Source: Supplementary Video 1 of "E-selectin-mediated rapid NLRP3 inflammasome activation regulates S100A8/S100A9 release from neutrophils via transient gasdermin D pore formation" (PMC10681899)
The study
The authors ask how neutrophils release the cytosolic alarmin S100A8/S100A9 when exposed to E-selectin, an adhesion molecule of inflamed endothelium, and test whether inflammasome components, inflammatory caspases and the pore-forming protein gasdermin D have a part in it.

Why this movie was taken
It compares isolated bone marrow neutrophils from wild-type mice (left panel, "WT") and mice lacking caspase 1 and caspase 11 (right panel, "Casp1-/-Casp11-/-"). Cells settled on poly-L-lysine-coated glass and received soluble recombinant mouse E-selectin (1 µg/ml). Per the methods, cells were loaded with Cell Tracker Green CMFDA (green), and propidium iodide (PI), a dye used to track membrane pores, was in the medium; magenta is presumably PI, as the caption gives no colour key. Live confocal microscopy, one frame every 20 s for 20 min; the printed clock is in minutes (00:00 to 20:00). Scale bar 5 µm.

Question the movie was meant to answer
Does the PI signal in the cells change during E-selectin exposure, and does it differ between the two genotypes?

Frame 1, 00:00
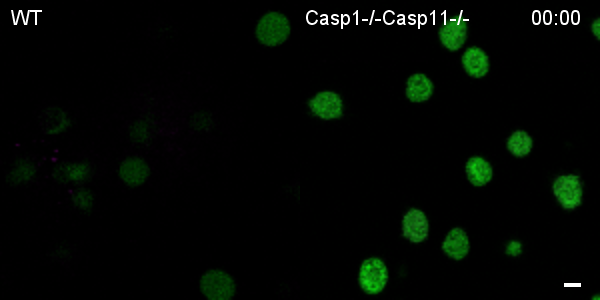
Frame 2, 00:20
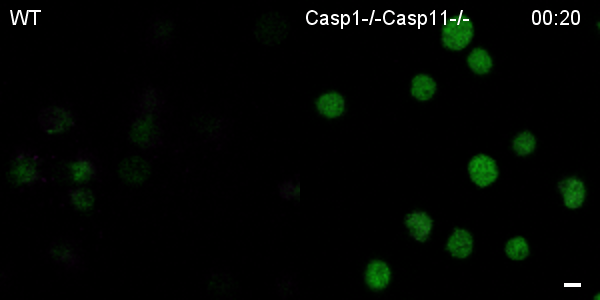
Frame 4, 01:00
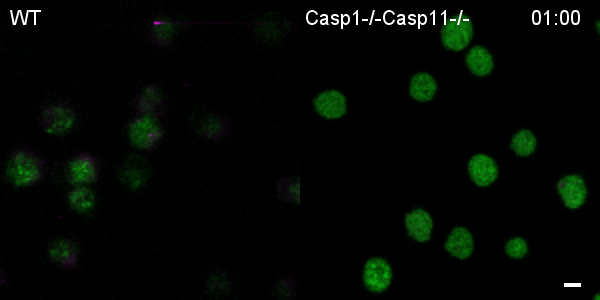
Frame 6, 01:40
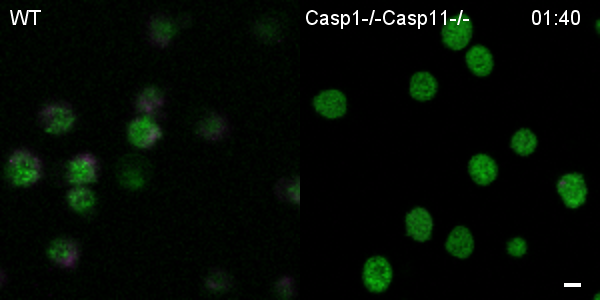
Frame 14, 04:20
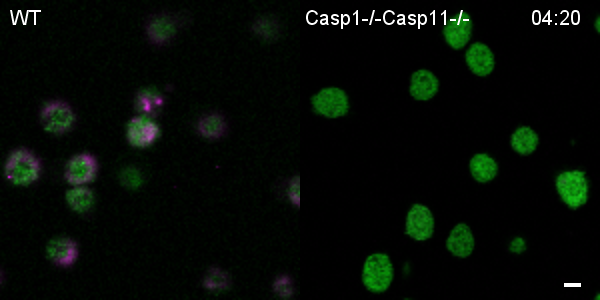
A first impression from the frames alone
Three wild-type cells lose most CMFDA within one 20 s frame and never regain it. Seen: at 00:00 these three cells are smooth, evenly filled discs. By 00:20 all are very dim and stay dim for 20 min, while other wild-type cells brighten. The later faint neighbour is still a disc of similar width at 00:20, only paler. By 01:40 it is a pale disc with an off-centre CMFDA core, and by about 03:20 mostly the core remains. The lower-edge cell later shows a defined C-shaped PI pattern with little CMFDA, so its nucleus seems to be in the plane while its cytosolic dye is low. Notes preferred a focal shift, but a shift that dims a cell without narrowing it and never reverses is not a full explanation. Inference: abrupt loss of soluble cytosol, minutes before visible PI filling, is still open. Against it, the drop is simultaneous in all three, and one of them later shows the least PI. A stage or focus jump at stimulus addition, or a floating cell replaced by another at the same site, could also do this.

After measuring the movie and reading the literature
Three neutrophils abruptly lose their filling dye
Three of three wild-type mouse neutrophils that were still smoothly filled with a cytoplasmic dye when the film starts lost most of it within 20 seconds, one of them leaving a pale, widening sphere, which probably means the cells became leaky, although a shift of focus contributes and was not measured separately.

The test that would settle this, a z-stack or focus record, does not exist in the material; nor do raw data, pre-addition frames or a second labelled movie. The pixel change is nevertheless real. Three of three wild-type cells still smoothly filled at 00:00 lose 62-93% of displayed CMFDA by 00:20, while eight of nine neighbours brighten.

Two of the three cells argue against simple defocus. The upper-right cell keeps its radius (16.5, 16.6 px) and edge as it dims about eightfold. The middle cell's disc widens from 14 to 18.5 px by 01:40 with a sharp border and an off-centre core, as an emptying, swelling cell would. The lower-edge cell narrows and blurs, so for it focus and dye loss cannot be told apart, and the upper-right cell blurs later.

The knockout panel is the best internal control, and it cuts both ways. It too is disturbed at this step: the field shifts 4.5 px and eight of eight fitted discs dim, two of them while widening. So focus can mimic part of the pattern. But the largest loss there is 32%, far less than in the wild-type cells.

Fig. 5e adds an independent clue. By eye it is the same field, and its '0 min' image shows the four left-hand cells full; in movie 00:00 these are dim and granular while the middle cell is full. That suggests neighbours emptied earlier, cell by cell. PI is lowest in the three holdouts through 02:40 (p = 0.009), but after dividing by green this holds for two of three, and it fades by 05:00. A knockout cell that takes up PI late shows no dye collapse, so dye loss and PI entry are not rigidly tied.

I put true dye loss as the main cause, in two of three cells, at about 72%, and swelling of the one at 60%. That E-selectin, caspases or gasdermin D cause it is inferred from still panels where control, MCC950 and knockout cells keep dye; handling or light remains possible.

The paper shows the dye loss in Fig. 5b,e but plots only PI and, in the passages read, does not describe it. A referee raised dye leakage and the authors had not formally tested it. Swelling and loss of small proteins through gasdermin pores are known in macrophages. What is left as new is the within-20 s loss in three neutrophils, and a question about dye-rich PI-negative cells in Fig. 5l.

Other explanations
1. Focus or stage jump as the main cause: about 20% for UR and MID, and the equal of dye loss for LOW. For: knockout field disturbed at the same step, 2 of 8 knockout discs widen while dimming, LOW shrinks and blurs, WT neighbours brighten together over frames 1-7. Against: UR unchanged in size and edge; largest knockout disc loss 32%, against 65-88% in MID and UR; dim and filled cells lie interleaved (cell I between UR and MID), against simple tilt.
2. Floating cells replaced by others: about 4%. UR and MID centres move <2 px at frame 1-2.
3. Lamp, gain or display step: <3% for the drop, because neighbours rise; plausible for later shared fluctuations.
4. Bleaching: <2%; selective and within one frame.
5. As cause of a real loss, handling, light or PI addition instead of E-selectin signalling: about 20-25% (overlaps the best explanation). For: most WT cells were already dim at the first frame; dye-rich PI-negative cells in Fig. 5l. Against: control, MCC950 and knockout panels keep dye.

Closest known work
Nearest, opened at passages: PMC5682879. In mouse macrophages, gasdermin D permeability coincides with swelling and arrest of movement, and GFP and tdTomato are lost while LDH is kept when lysis is suppressed. Same kind of event; it differs in cell, stimulus and 75 s sampling. Left as new here: a within-20 s loss of a small dye in 3 mouse neutrophils given E-selectin, with widening in 1.
PMC6294780 (opened at passages): balloon-like membrane protrusions with loss of integrity in macrophages.
PMC10611922 (opened at passages): calcein violet and PI imaged each minute; small dyes cross, organelles stay.
Abstract or opening only: PMC7200749, N-GSDMD in neutrophils does not permeabilise the plasma membrane, an opposing result; PMC8748731, pores open and close over tens of seconds; PMC12501301, reversible pores with survival.
Eight title/abstract searches found no report of this in E-selectin-treated neutrophils; not exhaustive.

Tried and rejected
Cell replacement and lateral drift for UR and MID; global gain change at frames 1-2; simple plane tilt. MID fits after frame 8: unstable, not used. Late PI-positive knockout cell as a positive control for dye loss: came out negative, PI 9 to 51 while green fell only from about 101 to 83, gradually; so PI entry need not bring dye collapse, which goes against a tight link between the two. PI-order claim for all three cells: dropped, because normalised to green LOW ranks 9th of 12. My earlier draft said seven of eight knockout discs dimmed to 0.69-0.91; a check gives eight of eight, 0.68-0.86, with six narrowing and two widening. Light-induced permeabilisation literature: nothing relevant.

